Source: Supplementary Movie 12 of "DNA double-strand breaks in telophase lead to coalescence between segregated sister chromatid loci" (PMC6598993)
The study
The authors arrest budding yeast (Saccharomyces cerevisiae) in telophase with the thermosensitive cdc15-2 allele at 37 °C, make DNA double-strand breaks, mostly with the drug phleomycin, and examine the cell's response, including checkpoint activity, chromosome position and the spindle.

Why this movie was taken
It is one of four movies (11-14) of microtubules in individual cells after 1 h in phleomycin (10 µg/mL). Green is taken to be GFP-Tub1 (tubulin), the study's microtubule label. Spindle pole bodies were labelled with Spc42-mCherry in the engineered strains, but no separate red signal is evident in the two frames seen. One mother-daughter pair is shown in a single panel; the white outline is not explained and appears to mark the cell border. Wide-field fluorescence, single focal plane. Stated timing is 2 s per frame for 2 min, but the file has 141 frames (about 103 distinct), so real time per file frame is uncertain. No clock or scale bar is visible.

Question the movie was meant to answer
How are microtubules arranged in this cell after phleomycin, and does their arrangement or position change during filming?

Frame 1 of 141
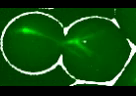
This budding yeast cell is held in telophase, the last stage before mother and daughter separate. Cdc15 is a kinase of the mitotic exit network. With it inactivated, sister chromatids segregate and the spindle elongates, but the cell cannot lower mitotic CDK activity enough to disassemble the spindle and divide. Normally a thin bundle of interpolar microtubules then spans the neck between two spindle pole bodies set well apart, while astral microtubules reach from the poles to the cortex, where dynein and other motors position them. Phleomycin has been breaking DNA for an hour; the question is whether this late spindle keeps its arrangement or its poles and microtubules move.

Both cell bodies remain joined at an open neck. GFP-Tub1 concentrates in one focus deep in one body, tapering into a faint strand toward the neck, so the spindle probably still connects the two halves, though one focal plane cannot prove continuity. In the other body, the brightest tubulin lies just inside the neck, and at least two microtubule bundles fan from it into the cytoplasm, probably astral microtubules from a pole. A fainter filament runs below them. That pole's likely position near the neck is unusual for a fully extended spindle and suggests displacement, but one frame cannot show movement. The small white spot matches the outline and is probably not tubulin.

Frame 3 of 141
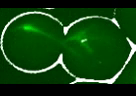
The pole near the neck starts to rise toward the upper cortex within a single 2 s exposure interval, so this arrested late spindle is not static. In the body where bundles fanned from a bright spot, that tubulin is now about 5% of the body's width nearer that cortex, slightly farther from the neck, more diffuse, and dimmer by more than general bleaching. The long upper bundle has faded, while the lower one persists at a steeper angle. The pole has probably pivoted and either moved during the exposure or tilted out of the single focal plane. Astral microtubules shrinking by catastrophe could also remove a bundle, but the focus blurring along with it favours movement or a change in depth. Dynein pulling astral microtubules along the cortex could do this, though no motor is visible here.

The opposite focus stays bright and shifts only slightly. Its strand now seems to line up through the neck with the faint lower filament. That filament may therefore be part of the spindle rather than astral, making the earlier assignment of the bright near-neck spot as the second pole less certain.

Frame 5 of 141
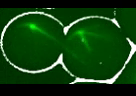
The pole in the previously quiet body now moves toward the neck, so both ends of this arrested spindle are mobile. Its tubulin focus shifts by a little under a tenth of that body's width in about 2 s and becomes more compact, while a faint filament, probably astral, trails toward the far cortex. Anaphase elongation drives poles apart, yet here their projected separation shortens by about 6%. The strand through the neck looks straighter, so it may be under tension from motors in the other body, but cortical pushing behind the pole or tilting could also contribute.

In the other body, the near-neck pole completes its rise, moving another 7% of the body's width toward the upper cortex and deeper, and is compact again with at least three arms: toward the neck, deeper into the body, and steeply downward. The focus sharpening as it settles suggests that its earlier blur was movement or depth rather than loss of microtubules, and the three arms restore confidence in a second pole there. The separate lower filament still lines up with the opposite strand, so some microtubules may cross the neck and bypass this pole.

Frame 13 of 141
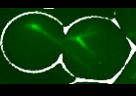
The pole near the neck drops away from the nearby upper cortex in several steps and then slows, moving closer to the mother-daughter axis while its microtubules pivot around it. This is not a rigid turn: the arm running deeper into the body swings upward, the steep arm becomes shallower, and the arm toward the neck flattens, as if their outer ends were partly held while the pole moved. The steep arm is now brighter and somewhat longer, through growth or by coming into focus. Its microtubules may be pulling the pole through cortical dynein, although pushing from the upper cortex would look similar.

The opposite pole advances only slightly. The projected distance between poles shortens by about 5%, mostly through that small advance, because the near-neck pole's drop runs largely across the line joining the poles. The neck-directed arm now nearly meets the opposite strand in the neck, strengthening the case for a bent spindle joining both poles. The lower filament continues straight past this junction and appears longer, so it may instead be an unpaired spindle bundle or an astral microtubule from the opposite pole that crosses the neck.

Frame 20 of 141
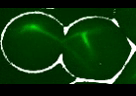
The near-neck pole reverses its earlier descent, moving deeper into its body and back toward the upper cortex, with one quick step followed by slower drift. The opposite pole retreats slightly from the neck, so projected pole separation grows by roughly 15%. This back-and-forth suggests shifting forces on the poles rather than steady elongation, though tilting could contribute to the change in distance. The steep arm becomes nearly perpendicular to the mother-daughter axis while keeping about the same length and outer position, so the pole swings around it. That arm cannot be winning by pulling now; it may be pushing, or the fading deeper arm may be drawing the pole inward.

The neck-directed arm lengthens and meets the opposite strand at a kink that stays in the neck, further supporting a continuous, bent spindle, perhaps constrained there. Behind the opposite pole, the astral filament becomes brighter and longer and curves away from the upper cortex, consistent with growth or sliding along the cortex, or with moving into focus.

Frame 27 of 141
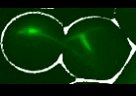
The pole in the less active body now moves most, dropping away from the upper cortex toward the mother-daughter axis by about 7% of that body's width. It drifts slowly, then steps fastest at the end, when the near-neck pole also shifts, moving back toward the neck. Pole separation barely changes, so the bent spindle probably shifts as a linked unit rather than elongating, though independent pulls could coincide.

Behind the descending pole, the arched astral filament straightens while its visible outer end stays at a similar height. This could be a buckled microtubule relaxing or one drawn taut by cortical dynein; the outer contact is not visible.

The spindle strand flattens, and the lower filament beyond the neck appears to tilt shallower with it. Their shared rotation about the neck supports a microtubule from this pole crossing into the other body. There, the steep arm leans away from perpendicular again, showing that its earlier swing was reversible.

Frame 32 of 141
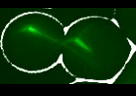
The near-neck pole again moves toward the neck and the mother-daughter axis, this time in one quick step of about a tenth of its body's width, after which it nearly holds still. Its steep arm keeps almost the same length and outer-end position while the pole swings, so it acts more like a strut than a pulling microtubule. Pulling by end-on shrinkage should shorten it, and dynein sliding should carry its outer end onward. The force may instead come from the deeper arm pushing off the upper cortex; that arm is now steeper and fainter. An out-of-focus pull remains possible.

The opposite pole drifts slightly back up and away from the neck, so projected pole separation falls by about 7%. The kink stays in the neck while the near-pole segment shortens and the other lengthens slightly, consistent with the spindle partly sliding through, though the mismatch suggests tilting too. Behind the opposite pole, the astral filament bends again and then appears shorter, through shrinkage or loss of focus.

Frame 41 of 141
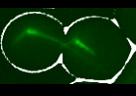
The spindle shifts back and forth through the neck as a linked unit. Both poles first drift toward the body with the steep arm, then reverse, with the far pole stepping fastest at the end, away from the neck and toward the mother-daughter axis. Pole separation changes little, so this is translation rather than elongation.

The likely driver of the return is the far pole's astral bundle. It first bends down, then straightens and extends toward the side cortex, and only afterward does the pole move along its direction. That order favours cortical capture and pulling, probably by dynein, although no motor or contact is visible and the lengthening could partly be a change in focus. The strand bows near this pole, as if its end were being turned faster than the rest could follow.

In the other body, the steep arm lengthens by about a fifth, probably by growth, while the deeper arm disappears. Its pole does not rebound toward the upper cortex, so my earlier idea that the deeper arm was pushing it down is weakened.

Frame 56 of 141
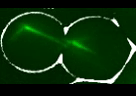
The far pole makes one round trip, moving away from the neck by about a tenth of its body's width, pausing, then returning part way and rising toward the upper cortex. Its astral bundle explains much of this. As the pole nears the side cortex, the bundle lengthens by about a quarter and its tip swings down beside that cortex; then the tip retreats and the bundle shortens as the pole comes back. End-on shrinkage should shorten the bundle during approach, so lateral sliding, probably by dynein, fits better, with shrinkage perhaps ending the pull.

The near-neck pole follows toward the neck, then moves away and finally steps back. Projected separation rises about 15% and recovers, so the linked unit is compliant, or tilts. The spindle strand, bowed during the pull, ends straight, as if bending relaxed.

In the neck, the strand and the near-pole arm now lie side by side rather than meeting at one kink, so a single continuous bundle is less certain. A faint deeper arm also reappears.

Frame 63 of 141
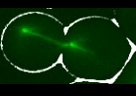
The spindle shifts again as one linked unit, this time toward the far pole's body. Both poles step by about 5% of a body width in the same direction, away from the upper cortex and along the neck axis, at nearly the same moments and with almost unchanged separation. Shared translation favours a force acting on one pole and transmitted through the spindle. The strand and near-pole arm also meet again at a kink in the neck, restoring confidence in a continuous, bent spindle.

The far pole's astral bundle fades and appears shorter before the main step, then is seen only as a faint, steep stub below the pole. The strand bows again near this pole. This fits a lateral pull by cortical dynein, or end-on shrinkage, but the pole briefly blurs, so a tilt in depth may hide the bundle's true length.

In the other body, the steep arm's outer end stays put while its pole recedes, so this arm lengthens only slightly and acts as a pivoting tether or strut.

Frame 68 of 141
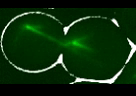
The linked spindle reverses its last excursion and slides back toward the body with the steep arm. Both poles move that way and toward the upper cortex, in a larger step then a smaller one; the far pole shifts about 7% of its body's width and the near-neck pole slightly less. Separation stays constant and the bow near the far pole straightens, as if the earlier sideways pull had been released.

Behind the far pole, a faint, curved astral filament now reaches down toward the side cortex. It could be pushing by growth or simply trailing from its outer end. Its return as the pole first moves suggests the earlier stub was partly out of focus, weakening shrinkage as its cause. On its neckward side the far pole also shows a short second arm diverging slightly from the main strand, so not all its neck-directed microtubules are bundled together.

In the other body, the steep arm's visible end barely moves as its pole approaches, so it appears slightly shorter, making a pull possible. The deeper arm is clearer, and the lower filament again lines up with the opposite strand, supporting microtubules that cross the neck and bypass this pole.

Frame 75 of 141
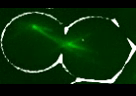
The two poles now converge, so the spindle is no longer just sliding through the neck as a fixed-length unit. The far pole steps toward the neck first while the near-neck pole mostly drops; then both advance together in two further steps. The far pole moves about 11% of its body's width and the near-neck pole about 7%, and projected separation falls by about a fifth in 6 s, the largest shortening so far.

The near-pole arm collapses onto the opposite strand, losing the kink. By the end a faint arm from the near-neck pole cuts across that strand and points toward the lower side of the far body, so the two poles' bundles cross in an X in the neck instead of joining end to end. Crossing arms would be expected if interpolar bundles from opposite poles had come apart, though they could also lie at different depths. Alternatively, half-spindles still in contact may be sliding into greater overlap, the reverse of anaphase elongation, and tilting could account for part of the shortening. Either way, the rigid linkage I inferred earlier holds only at times.

The near-neck pole's deeper arm appears longer as its pole retreats from it. Its growth could be pushing the pole neckward, or more of it may have come into focus. The far pole's second neckward arm is longer and clearer; its astral filament is faint and shallower, with no clear sign of driving the motion.

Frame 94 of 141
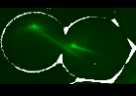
The spindle re-extends after its collapse, then partly shortens again, so its length fluctuates rather than increasing steadily as in anaphase. The near-neck pole does most of the work, moving deeper into its body by about a tenth of its width, while the far pole retreats slightly. Projected separation rises by nearly a quarter, holds briefly, then loses much of that gain as both poles return neckward. Opposed astral pulls could extend it and their release relax it, though tilting may contribute.

At first the near-neck pole's arm still crosses the opposite strand in an X. As this pole recedes, the crossing arm is lost and a neckward arm instead lies parallel above the strand, which now runs straight through the neck and past the near-neck pole. Bundles that cross and then lie side by side make a continuous, kinked spindle doubtful: these are probably separate bundles, either loosely joined half-spindles or interpolar microtubules detached from their partners. An astral bundle crossing the neck remains possible.

The near-neck pole's upper arm fades, and by the end its neckward arm is no longer distinct. Its lower arm ends longer, by growth or better focus, while the bypassing strand appears shorter.

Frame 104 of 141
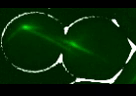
The far pole is now drawn toward its side cortex without dragging its partner, the clearest sign yet that the two ends are only loosely coupled. It makes a quick step of about 9% of its body's width within 2 s, a small rebound, then a second step and slower drift, totalling about 14%, while the near-neck pole barely shifts. Projected separation rises by roughly 15%. The far pole's astral bundle steepens and sharpens during the first step, and its tip then appears to reach the side cortex as the pole continues that way. This fits cortical capture and pulling, probably by dynein, though some sharpening may be focus.

The strand crossing the neck retracts with the far pole, its tip withdrawing from the other body by a similar distance. It therefore probably belongs to that pole and slides past the near-neck one, which weakens my earlier "linked unit." The near-neck pole's neckward arm is distinct again, running roughly parallel above it, and the far pole's second neckward arm is still present but short.

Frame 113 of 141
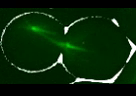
The far pole returns to where its last pull began, probably because its microtubules let go of the side cortex, while the near-neck pole also moves inward, so the spindle collapses again. Both first move toward the neck, by similar steps; the near-neck pole then stops, rises slightly and holds while the far pole keeps coming. Projected separation falls by about a quarter, though some of this may be tilt.

The far pole's astral bundle shortens, swings shallow and fades as the pole leaves, fitting detachment or shrinkage and the end of dynein pulling. Release alone does not explain the near-neck pole's approach; inward sliding of overlapping microtubules by a kinesin-14 such as Kar3 is one guess, but a weak one, since in cdc15-2 cells arrested without added DNA damage Kar3 is brightest at or near the poles, with only irregular spots along the spindle [PMC10281266].

The crossing strand now meets the near-neck pole's arm at a kink, and its bypassing tip is lost in faint haze. Coupling is therefore probably intermittent, rather than consistently loose as I concluded last time. The far pole's second neckward arm roughly doubles in visible length, by growth or better focus. The near-neck pole's deeper arm first trails, then fades.

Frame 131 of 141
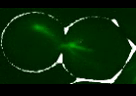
The poles reach their closest approach, and then their neckward bundles no longer line up, as if the two halves of the spindle had come apart. Projected separation bottoms out at about a third below its starting value while the near-neck pole sits by the neck. That pole then steps deeper into its body by about 6% of that body's width and drifts a little further before easing back. As it steps, the strand joining it to the far pole fades, and its neckward arm is left with a seemingly free end. That arm swings away from the far pole's strand and curves toward the lower side of the neck, restoring the X seen after the earlier collapse, then flattens and dims. Focus alone could hide a link, since the far pole and its arms blur into one broad bundle, but it does not easily explain the swing, so detached interpolar bundles are the likelier reading.

The far pole drifts about 5% neckward, so projected separation ends almost unchanged. The near-neck pole's main arm keeps roughly the same length while its tip advances ahead of the pole. Here it acts less like the fixed strut I described earlier; sliding by dynein would fit, though no cortical contact is visible. A faint steeper bundle also sharpens below this pole.

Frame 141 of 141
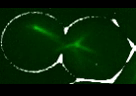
The halves of the spindle stay out of line and their poles move apart again, mostly through the near-neck pole. It holds for the first half of the interval, then moves deeper into its body in two steps totalling about 8% of its width. The far pole retreats only slightly, and projected separation rises by about a tenth.

The near-neck pole's neckward arm first bends toward the lower side of the neck, then straightens. Its tip stays just inside the other body while the pole recedes, so the arm ends about a third longer. Growth against a held tip could push the pole inward; a pull from the deeper arm, which becomes distinct as the pole steps, is equally possible. The far pole's strand sharpens into one straight bundle, probably by coming into focus, yet points across the neckward arm rather than along it. That supports separate bundles, though they may touch.

Through filming, this telophase-arrested spindle remains assembled but keeps changing length, position and linkage. Without an untreated cell, this movie cannot attribute that to phleomycin.

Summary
Telophase arrest in budding yeast leaves the spindle assembled because, without Cdc15, mitotic exit cannot be completed. Here GFP-Tub1 shows two probable poles, one in each body, with arms reaching toward the neck and into the cytoplasm. The file holds 59 distinct exposures, which at the stated 2 s each gives just under 2 min.

In frames 1-20 (16 s) the near-neck pole rose to the upper cortex, dropped and reversed while its arms pivoted. In frames 20-68 (to 56 s) the poles sometimes shuttled together along the neck axis, most clearly in 56-68, and the far pole moved in the direction its astral bundle had extended (32-41). In frames 68-75 the poles converged by about a fifth, and their bundles crossed in the neck (75-82), then lay side by side (82-94). Separation fluctuated, reaching its minimum, about a third below the start, at frame 116 (96 s); the bundles crossed again from 125. At the end projected separation was about a sixth shorter than at the start. After frame 68 the poles more often moved in opposite directions along the neck axis than together. Cortical pulling, microtubule growth and sliding could all contribute, as could tilt in this single focal plane.

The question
The movie answers this in large part. Each half contains a probable pole bearing neck-directed and astral-like arms, rather than one steady, straight telophase spindle. The neck-directed bundles only intermittently line up: they look bent and joined in frame 20, crossed in frame 77, parallel and bypassing in frame 89, and crossed again in frame 141. This fits the class named in the movie's own legend, a spindle with apparently detached interpolar microtubules. The paper's companion movies, all after phleomycin, show a shorter, stable spindle (Movie 11), bundles that reattach (Movie 13) and no apparent interpolar bundle (Movie 14). Position changes too, since both poles repeatedly advance and retreat, and frame 116 shows them much closer than frame 1.

True length, continuity and breakage are unresolved without depth or a visible pole marker. One cell, with no untreated tubulin movie among the paper's set, cannot show that phleomycin causes this behaviour, and without a scale bar speeds can be given only in body widths.

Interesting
1. Pole separation shortens during late arrest (68-75, 104-116), perhaps bringing segregated chromosomes closer. Half-spindles may slide back into overlap, or detached halves may simply move independently; the crossed bundles favour the second. Shortening in projection is clear, its mechanism is not. Three-dimensional imaging of Spc42, Ase1 and tagged loci, with and without phleomycin, and in *kar3* or *cin8* mutants, would test it.

2. A strand from the far pole runs past the near-neck pole (clearest at 82-94) and withdraws with its own pole (94-104). A faint filament in line with the far strand already did so in frames 3-29. It is probably a detached interpolar bundle, though an astral microtubule crossing the neck is possible. I am fairly confident that it bypasses the pole, less so of its identity. Ase1 and a nuclear-envelope marker would help, since interpolar microtubules should lie inside the nucleus.

3. Extension of the far pole's astral bundle toward the side cortex preceded (32-41) or accompanied (94-104) pole movement in that direction. Dynein capture is plausible, with moderate confidence at best: yeast dynein can pull both by sliding microtubules along the cortex and by end capture with shrinkage [PMC6080947]. The quickest far-pole steps cover about 9% of its body's width in 2 s. If that body is 5-6 µm across, a guess, this is about 0.25 µm/s, roughly twice the 128 nm/s of a minimal purified yeast dynein [PMC5732302], so release of bent microtubules or tilt may add to them. Loss of Dyn1 or Num1 should reduce these excursions; labelled dynein could show whether contact comes first.

